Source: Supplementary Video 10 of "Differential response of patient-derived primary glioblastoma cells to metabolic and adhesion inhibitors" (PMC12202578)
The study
The authors grow primary stem-like glioblastoma cells from tumour regions that differed in 5-ALA fluorescence during surgery (strong core, weak rim, non-fluorescent margin), and test two drugs on them: GSK2256098, a focal adhesion kinase inhibitor, and Gboxin, an F0F1 ATP synthase inhibitor.

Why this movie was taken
It follows one line after one drug. The label in the frames reads "Patient A (N1 non-fluorescent) post Gboxin treatment"; N1 comes from a non-fluorescent tumour margin. "Non-fluorescent" describes the tissue at surgery; the movie is a single greyscale, apparently transmitted-light view with no fluorescent marker. Cells sit on soft, matrix-coated PDMS (shear modulus about 1.5 kPa), chosen to be in the stiffness range met by infiltrating glioblastoma cells. Gboxin was given near or above the line's IC50; the exact dose in this movie is not stated here. The methods give one image every 10 min for 48 h; no clock is printed. The white bar is a scale bar with no printed length.

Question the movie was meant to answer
How do the shape, attachment, survival and number of these cells behave over time after Gboxin is added?

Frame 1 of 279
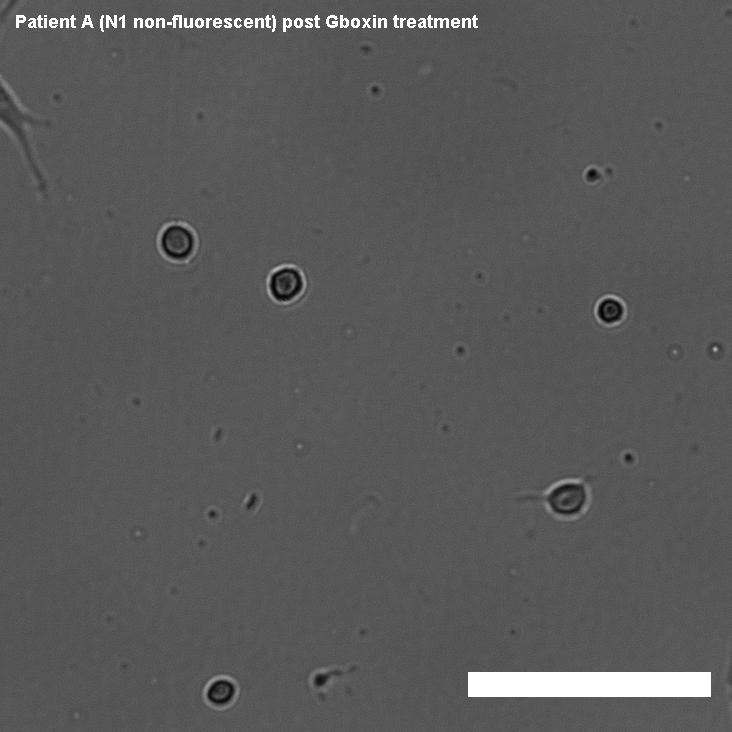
These are isolated glioblastoma stem-like cells grown from a non-fluorescent tumour margin, tissue where infiltrating cells escape the bulk tumour. To spread and crawl, such cells bind matrix through integrins, build adhesions that signal through focal adhesion kinase, and push out actin-driven processes while myosin pulls on the substrate. Actin turnover, myosin contraction and ion pumping all consume ATP. In other work, Gboxin, a positively charged molecule, accumulates in the highly polarised mitochondria of glioblastoma cells and blocks F0F1 ATP synthase. The movie therefore asks whether these cells can hold their shape, attachment and viability without that ATP source, or can get by on glycolysis.

At the start, most cells are barely spread. Four are compact spheres whose smooth edges refract light strongly, as tall, weakly attached cells do. A fifth has a rounded body but keeps a thin process on one side, so it has some hold on the matrix, and a cell at the field's edge is flattened with branching extensions. The spheres are intact, without obvious blebs; they could be unspread after plating, rounded by drug, or already dead. One still frame cannot separate these, nor show that Gboxin caused the rounding. Small fragments nearby are probably debris from earlier cell death.

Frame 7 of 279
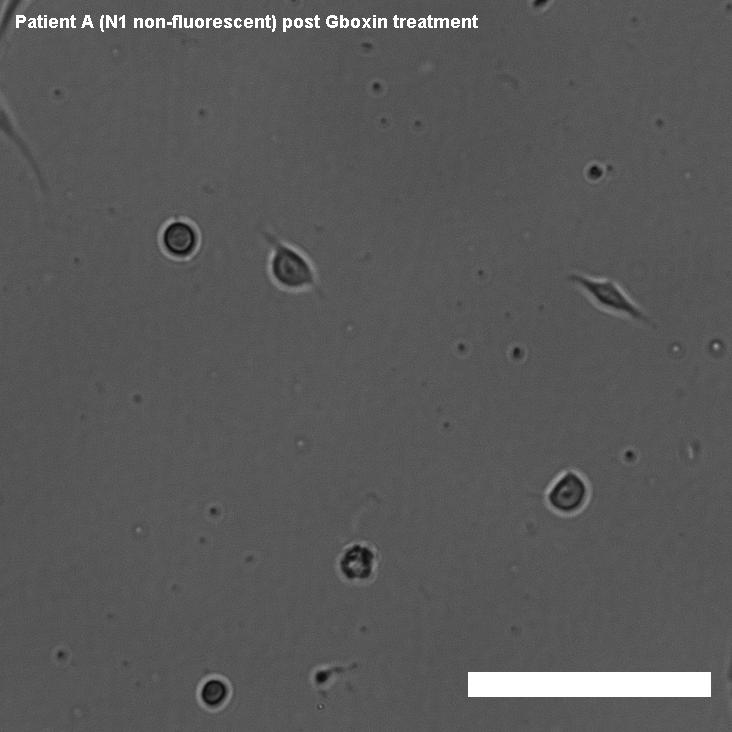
At least two of the four spheres were alive and able to adhere, so for them the earlier possibility of death is ruled out. Within about an hour, the central sphere flattens, pushes out several pointed processes, then draws most of them back into a thicker, tapered body. The small sphere on the far side spreads slightly later and narrows into a two-ended spindle, a shape common in migrating glioma cells. Integrin adhesions and actin polymerisation probably drive the spreading, with myosin pulling in the losing processes until one axis wins. Both cells therefore still have ATP for this work, perhaps from glycolysis or because Gboxin has not yet taken full effect.

The response is uneven: two spheres stay round, and the cell with the thin process retracts it without spreading, though its body later becomes pointed elsewhere. A lumpy, granular sphere appears only in the latest frame, so it probably drifted in; its texture suggests a dying cell, but not one seen dying here.

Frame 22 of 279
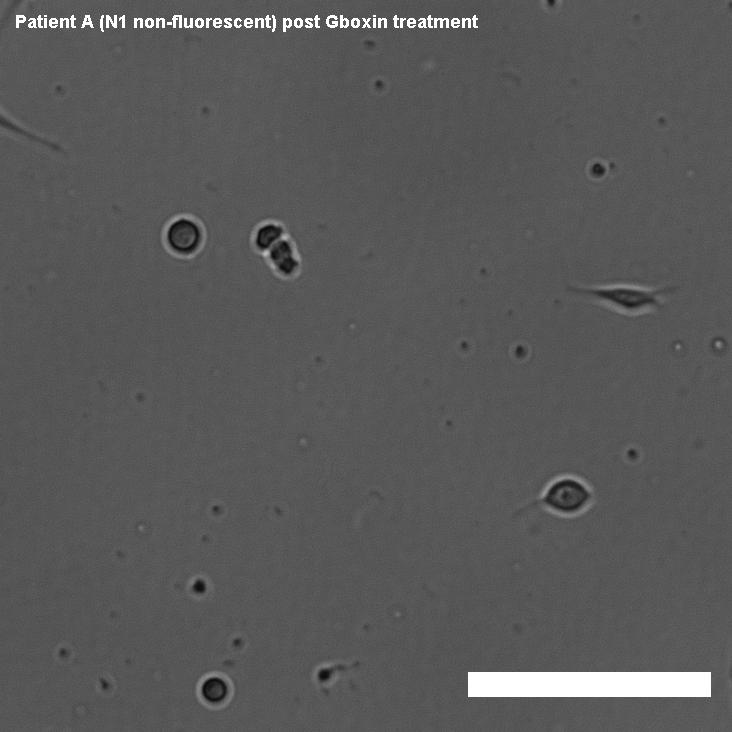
The central cell gives up its hold on the matrix and rounds into a smooth sphere within about half an hour, stays round for at least an hour, then within the last half hour becomes a cluster of dark, unequal lobes. Two explanations fit. In mitosis, a cell disassembles adhesions, stiffens its cortex and then splits, and daughters often bleb during cytokinesis; the timing and roughly two-part shape suit this. In apoptosis, caspase-driven myosin contraction breaks the cell into lobes, which suits the lumpy, uneven texture. Respreading daughters would settle it, so neither a division nor a Gboxin death can be counted yet.

The spindle cell stays attached, turning, shortening and lengthening again with a forked end, so its actin and adhesions are still being remodelled. The cell beyond it keeps a rounded body but regrows a thin process. The two remaining spheres never spread. The granular sphere soon vanished, which fits a loose, drifting body.

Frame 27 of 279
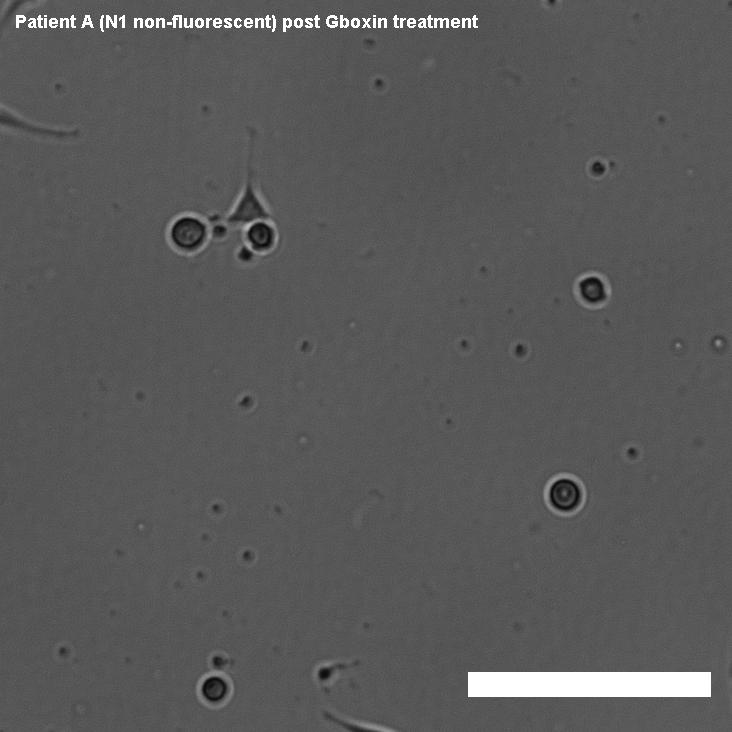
The central cell has almost certainly divided, which answers the question left open at frame 22. Within ten minutes one half of the lobed pair flattens into a pointed shape, and by half an hour it is a triangular cell with a long, thin process, which apoptotic fragments would not do. The daughter is probably rebuilding integrin adhesions and polymerising actin as its mitotic cortex relaxes. Its sister stays round, with an irregular edge for a time, so it may be respreading late or failing; its fate is open. This cell could therefore still complete division and spread after Gboxin was added.

The spindle cell lengthens, then pulls in one end, then the other, and is compact within about half an hour. The cell beyond it also loses its process and rounds. Either could be entering mitosis or losing adhesion as ATP falls; splitting, respreading or blebbing would tell. The small bodies now beside the daughters drifted in, so they are not pieces shed by them.

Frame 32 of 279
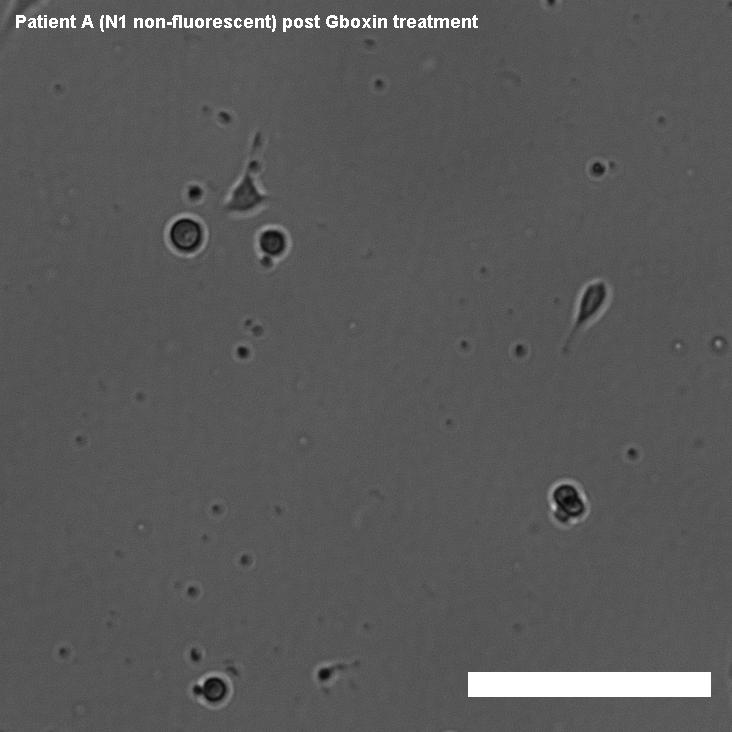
The two cells that rounded up by frame 27 now go different ways. The compact one with an angular outline respreads within about 20 minutes into a two-ended spindle. It lengthens for 20 more, then withdraws its upper end, leaving a plump body with one trailing process. Its rounding was therefore temporary loss of grip rather than mitosis or death, and it can still rebuild adhesions, assemble actin and contract, so ATP is evidently not yet limiting.

The smoother sphere stays round for about 40 minutes, then becomes a cluster of unequal dark lobes within ten. The earlier cell did the same before producing a spreading daughter, so this is probably division with blebbing, but apoptosis remains possible until the lobes separate, respread or break up.

The spread daughter narrows, then broadens its base again, while its sister stays round and still has not spread. The two long-standing spheres do not change. Processes of two cells at the field's edge withdraw from view, by retraction or migration.

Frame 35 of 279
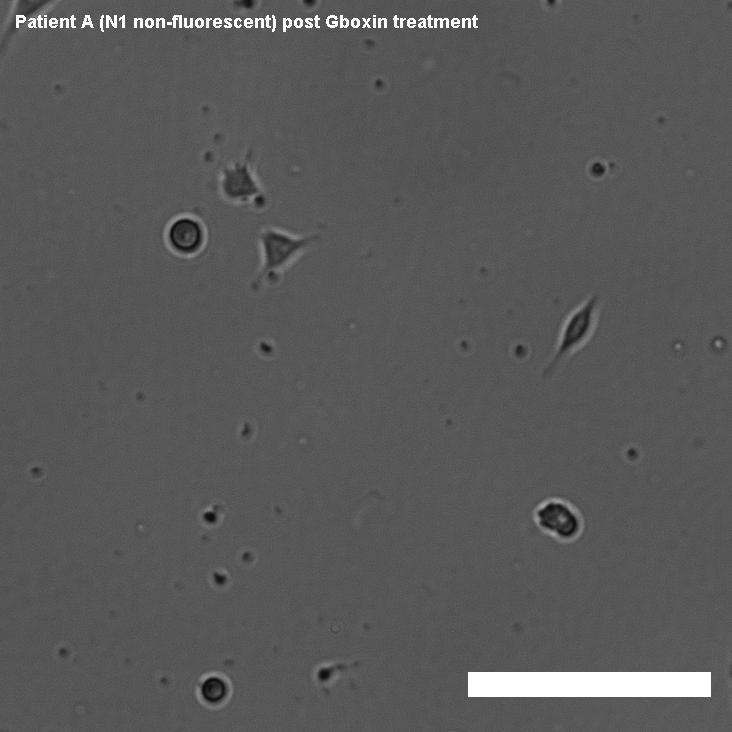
The late sister of the first division is viable, so that mitosis gave two daughters that can both adhere. She flattens within about ten minutes and is a triangular cell with pointed processes by half an hour, having stayed round roughly an hour and a half longer than the first daughter. Sisters can differ in how quickly their cortex relaxes and integrin adhesions re-form. The first daughter meanwhile draws in her long process and ends as a compact cell with short spikes, still attached.

The second lobed cell now looks like a division too: it resolves into two similar rounded bodies with a clear cleft, as a cytokinetic furrow would produce, rather than many fragments. The pair then turns and presses together, with a scalloped edge that is probably blebbing. Neither has spread, so failed separation or later death remains possible.

The spindle cell shortens, then regrows its second end. Gboxin has not yet stopped division or spreading here; the two long-standing spheres remain inert.

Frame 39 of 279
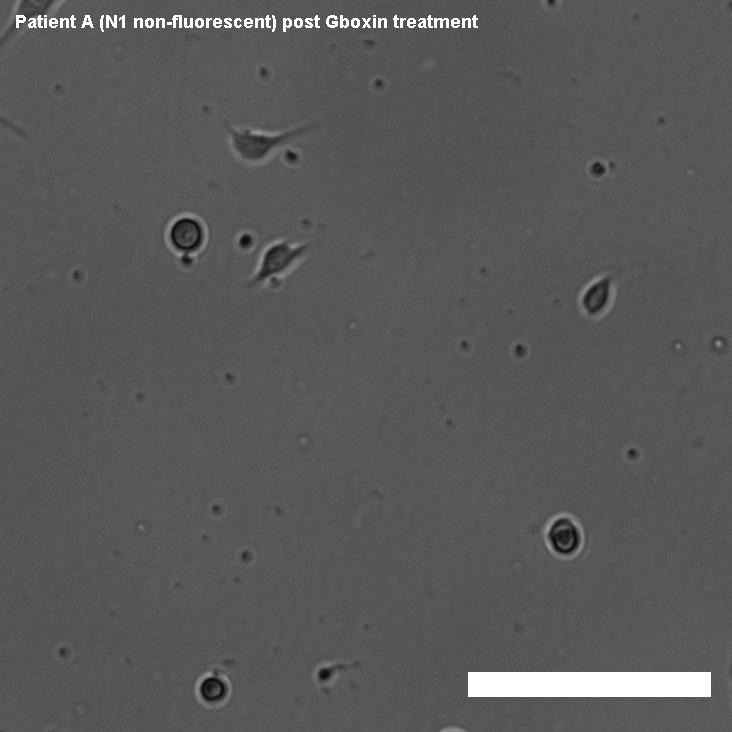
The spindle cell takes a clear migratory step. It stays stretched between two ends for about half an hour, then within ten minutes frees its trailing process and its body moves forward, leaving it plump with one faint process ahead. Myosin tension probably built up until the rear adhesions gave way, as in saltatory glioma migration, so grip, contraction and polarity still work.

The first daughter re-extends from her short-spiked shape and moves away from her sister, ending with a long process on one side. The sister narrows from a triangle into a short two-ended cell. Both remain attached and motile.

The second lobed cell complicates the division reading. Its cleft disappears within ten minutes, and a compact, round profile with internal contours persists for half an hour. Daughters may be stacked, a furrow may have regressed, or one blebbing cell may have rounded up; my frame 35 reading of a division is now less secure. The two inert spheres are unchanged.

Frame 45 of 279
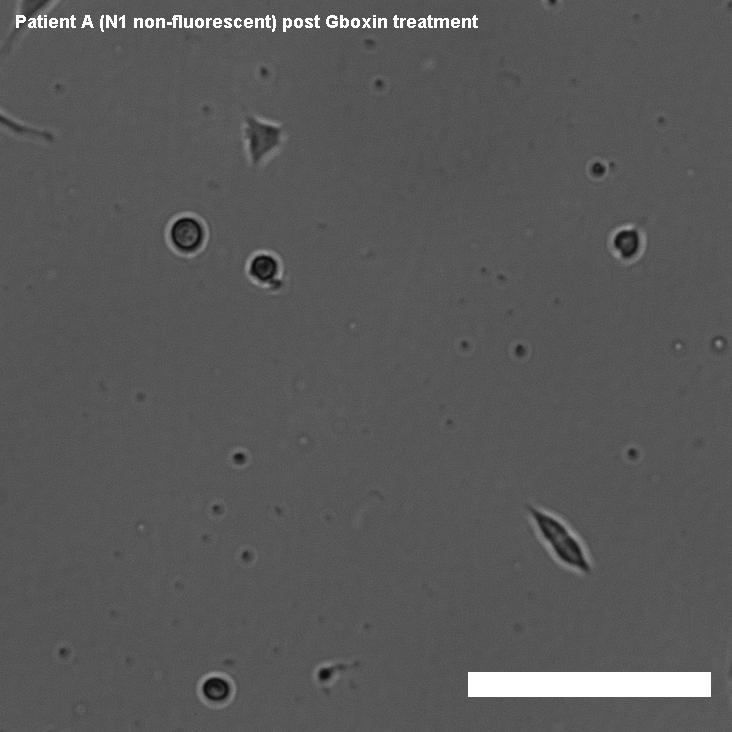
The second lobed cell is alive: its cleft returns within ten minutes, the two halves flatten into angular shapes by half an hour, and together they stretch into a spindle. Apoptotic fragments would not re-adhere in this way. Because a faint waist persists but the halves do not part, they may be two daughters still joined by a midbody, or one binucleate cell after a failed furrow. Division is again the better reading: before treatment, daughters of this same line stretched as one waisted spindle before parting. Two cells cannot yet be counted, though.

The second daughter of the first division lengthens, pulls in one end and then the other, and is round by 40 minutes. A second mitosis less than four hours after her birth is unlikely, so she has probably lost adhesion, perhaps temporarily; a small lump beside her may be a bleb or a drifting body. Her sister retracts her long process but respreads as a triangle. The migratory spindle stretches and advances, then rounds abruptly in the last ten minutes. It has recovered from rounding before, so this is not yet evidence of death. The inert spheres remain unchanged.

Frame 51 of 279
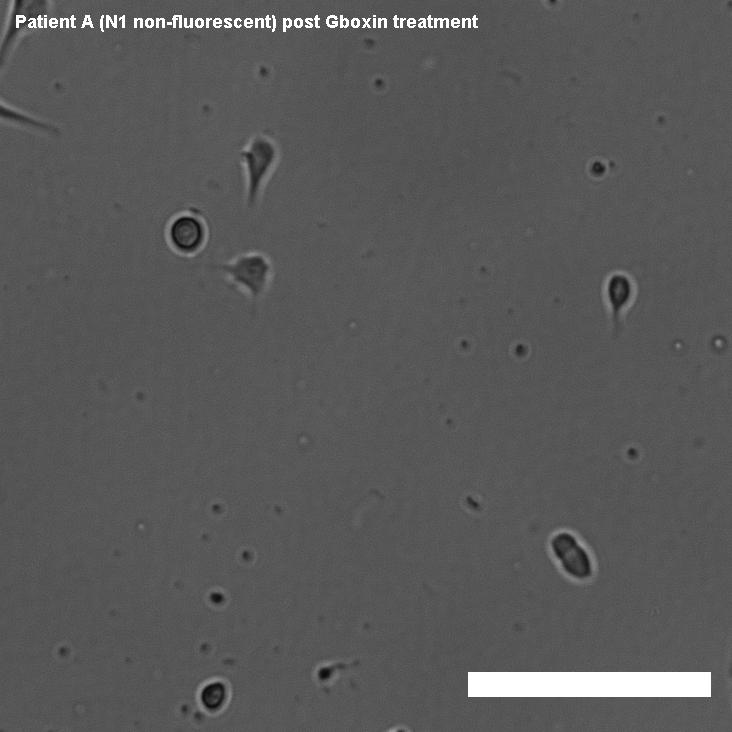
The second daughter lost her grip only temporarily, as suspected at frame 45. She stays round for about 30 minutes, with small dark lobes beside her that change from frame to frame, then within ten minutes flattens into a triangle and holds that shape. The lobes could be blebs or debris, since similar loose bodies drift nearby, but recovery this complete argues against apoptosis. She is probably rebuilding integrin adhesions and an actin-supported edge.

The migratory cell also recovers: it stretches into a spindle within 20 minutes, retracts abruptly, then moves on as a teardrop with one thin process. Repeated grip and release suggest myosin tension outpacing adhesions that hold only briefly on this soft matrix. The same line also rounds and respreads repeatedly before treatment, so this behaviour need not be a Gboxin effect. The first daughter narrows from a many-pointed shape into a teardrop.

The joined pair shortens, re-extends one end, then contracts, with its waist sharper. That favours two daughters, though they remain attached. The lower inert sphere becomes slightly angular, too little to call spreading; the upper one is unchanged. No death is evident.

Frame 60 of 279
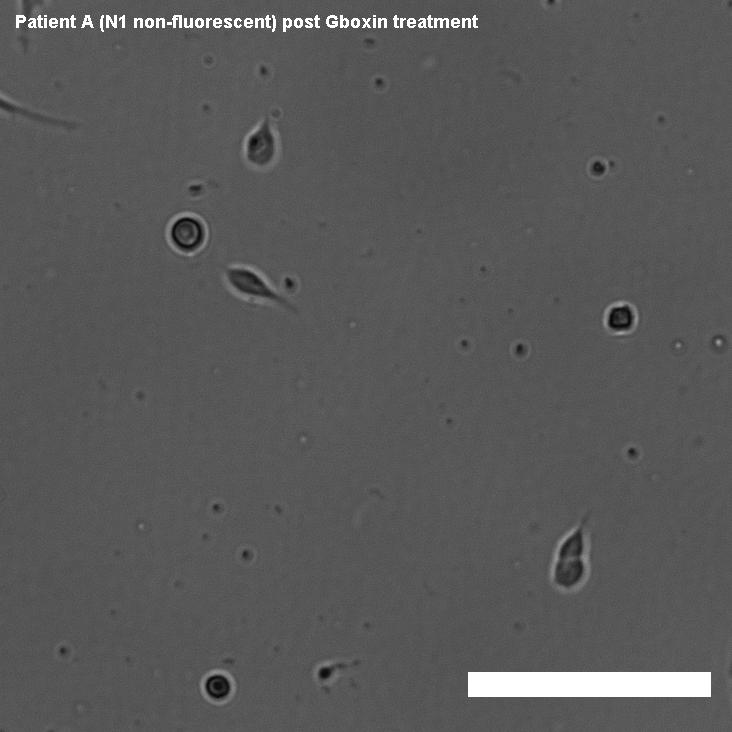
The lower sphere, inert until now, turns out to be alive. Having become angular at frame 51, it pushes out broad lobes that change place from one frame to the next for the rest of the interval, wobbles on the spot and is smooth again for moments between, without losing size or spreading. Changing lobes like these are probably blebs, where myosin pressure lifts membrane off the actin cortex, which still needs ATP. Blebbing can precede apoptosis, but a weakly attached cell can also bleb and live, so its fate is open.

The migratory cell loses its grip again, and has not recovered by the end of the interval. It stretches into a spindle, shortens, then within ten minutes becomes a compact, dark body and stays so for about 50 minutes, changing from lumpy to notched to angular. Its previous rounding reversed within 20 minutes. It lacks the smooth round phase seen before the earlier divisions, so mitosis is less likely; early apoptosis or ATP shortage deserves consideration, but respreading remains possible.

The joined pair respreads, turns and lengthens as a unit, then shortens. A sharp boundary between its halves strengthens the case for two daughters. The first daughter broadens, then tapers at the opposite end, so her polarity is not fixed. The second narrows from a triangle into a spindle with one long process. The upper sphere is unchanged.

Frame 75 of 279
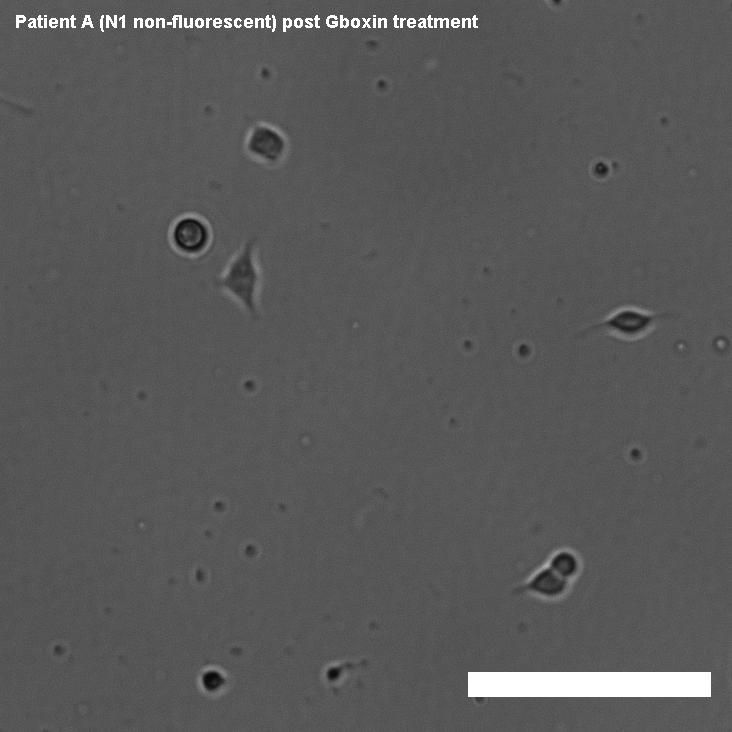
The lower sphere's blebbing now ends in collapse. It makes one last elongated, lobed shape within ten minutes, then over the next 50 minutes loses about two-fifths of its projected area and becomes a small, dark, slightly pointed body that stays fixed for the remaining hour and a half. Lobing followed by shrinkage fits apoptosis, with myosin driving the blebs and loss of ions and water the shrinkage, and it makes attempted attachment unlikely. It is probably the first death among the cells followed here, at about 11 hours.

The migratory cell was neither dying nor dividing: after roughly two and a half hours rounded, it respreads as a single spindle with two fine processes. It first becomes slightly oval, then extends within about half an hour, probably as integrin adhesions re-form and actin pushes out both ends. Longer rounding could reflect weak adhesion or an energy shortfall, but it was reversible.

The joined pair now behaves as two daughters. They stretch in opposite directions, thinning their waist, then recoil within half an hour; one ends round while the other grows a pointed process. Separate cortical control argues strongly against one binucleate cell, though a midbody or adhesion may still link them.

Both daughters of the first division round briefly and respread. The upper sphere is unchanged.

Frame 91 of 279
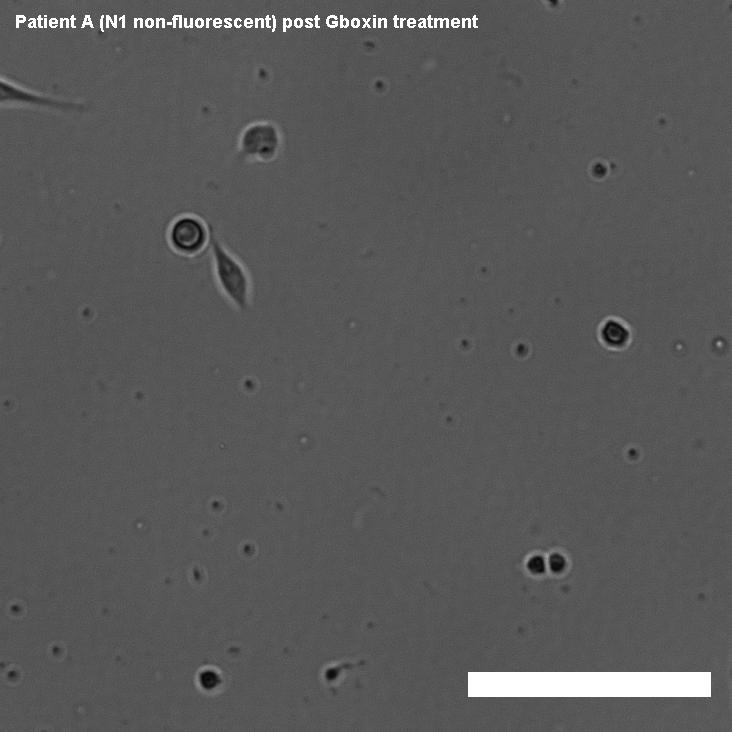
The paired daughters of the second division are now very probably dying, together. Within 20 minutes the spread one withdraws its process and both become dark and lobed. From about an hour into the interval several small bodies pinch off around them, as caspase-driven myosin contraction would cause. The two then round into smooth, refractile spheres beside each other, and their fragments fade. The end is abrupt: one sister loses about 40% of its projected area and its bright rim between one frame and the next, at about 14.5 hours, and the other does the same half an hour later. A change this fast suggests a membrane that suddenly lost its ability to hold ions and water, after blebbing typical of apoptosis; lack of respreading still needs confirming. Sisters inherit similar mitochondria and death regulators, which could explain their near synchrony; in a cisplatin-treated colon cancer line, sisters shared their fate about 80% of the time and closeness did not explain it [PMC6299096]. Gboxin is a plausible trigger but is not shown to be the cause.

The migratory cell stays a stretched spindle for about 80 minutes, then rounds and remains so, as it has done reversibly before. One daughter of the first division shortens, then re-extends until its tip reaches the inert sphere beside it; the other stays compact. A cell at the field's edge extends a long process. The lower sphere stays small and dark, as a dead cell would.

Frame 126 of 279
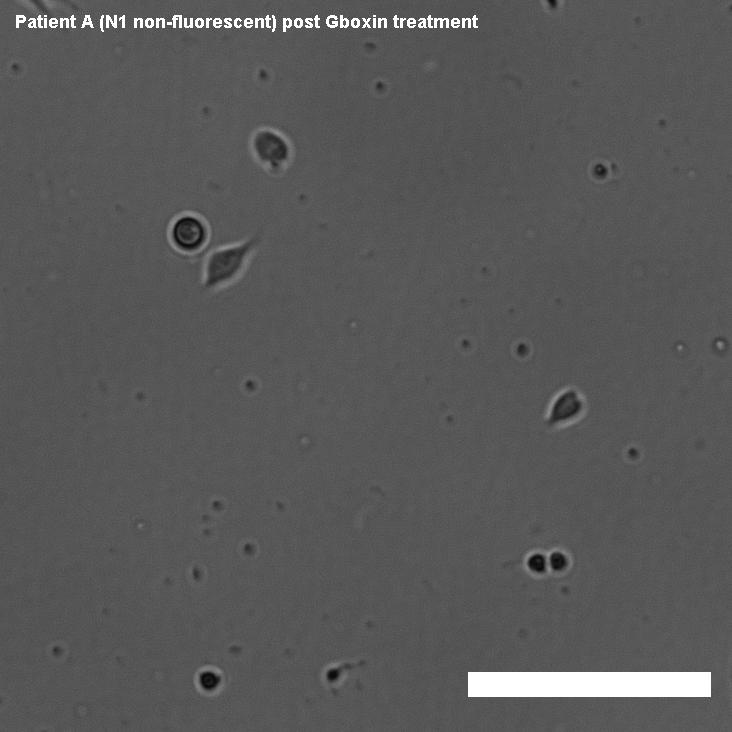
The lack of respreading confirms that the second-division pair is dead: for nearly six hours both stay as small, dense remnants that neither spread nor regain volume. The lower shrunken sphere is equally static, so it too is almost certainly dead.

Gboxin has not disabled the other cells by about 21 hours. The migratory cell stays round for roughly four hours more, over five hours in all and its longest loss of grip so far, without the shrinkage seen in the dead cells. Within the next hour it stretches into a spindle and moves on as a teardrop. It evidently still has ATP for adhesion and contraction, perhaps from glycolysis or incomplete inhibition.

One first-division daughter pulls up against the inert sphere, stays there for about four hours, then repolarises and leaves. The sphere hardly shifts, so it is probably anchored, though its viability is unknown. Her sister stays poorly spread with changing lobes at her edge, turns dark and lumpy midway, then flattens again: reversible contraction or blebbing is likelier than apoptosis. The cell at the field's edge withdraws its long process from view.

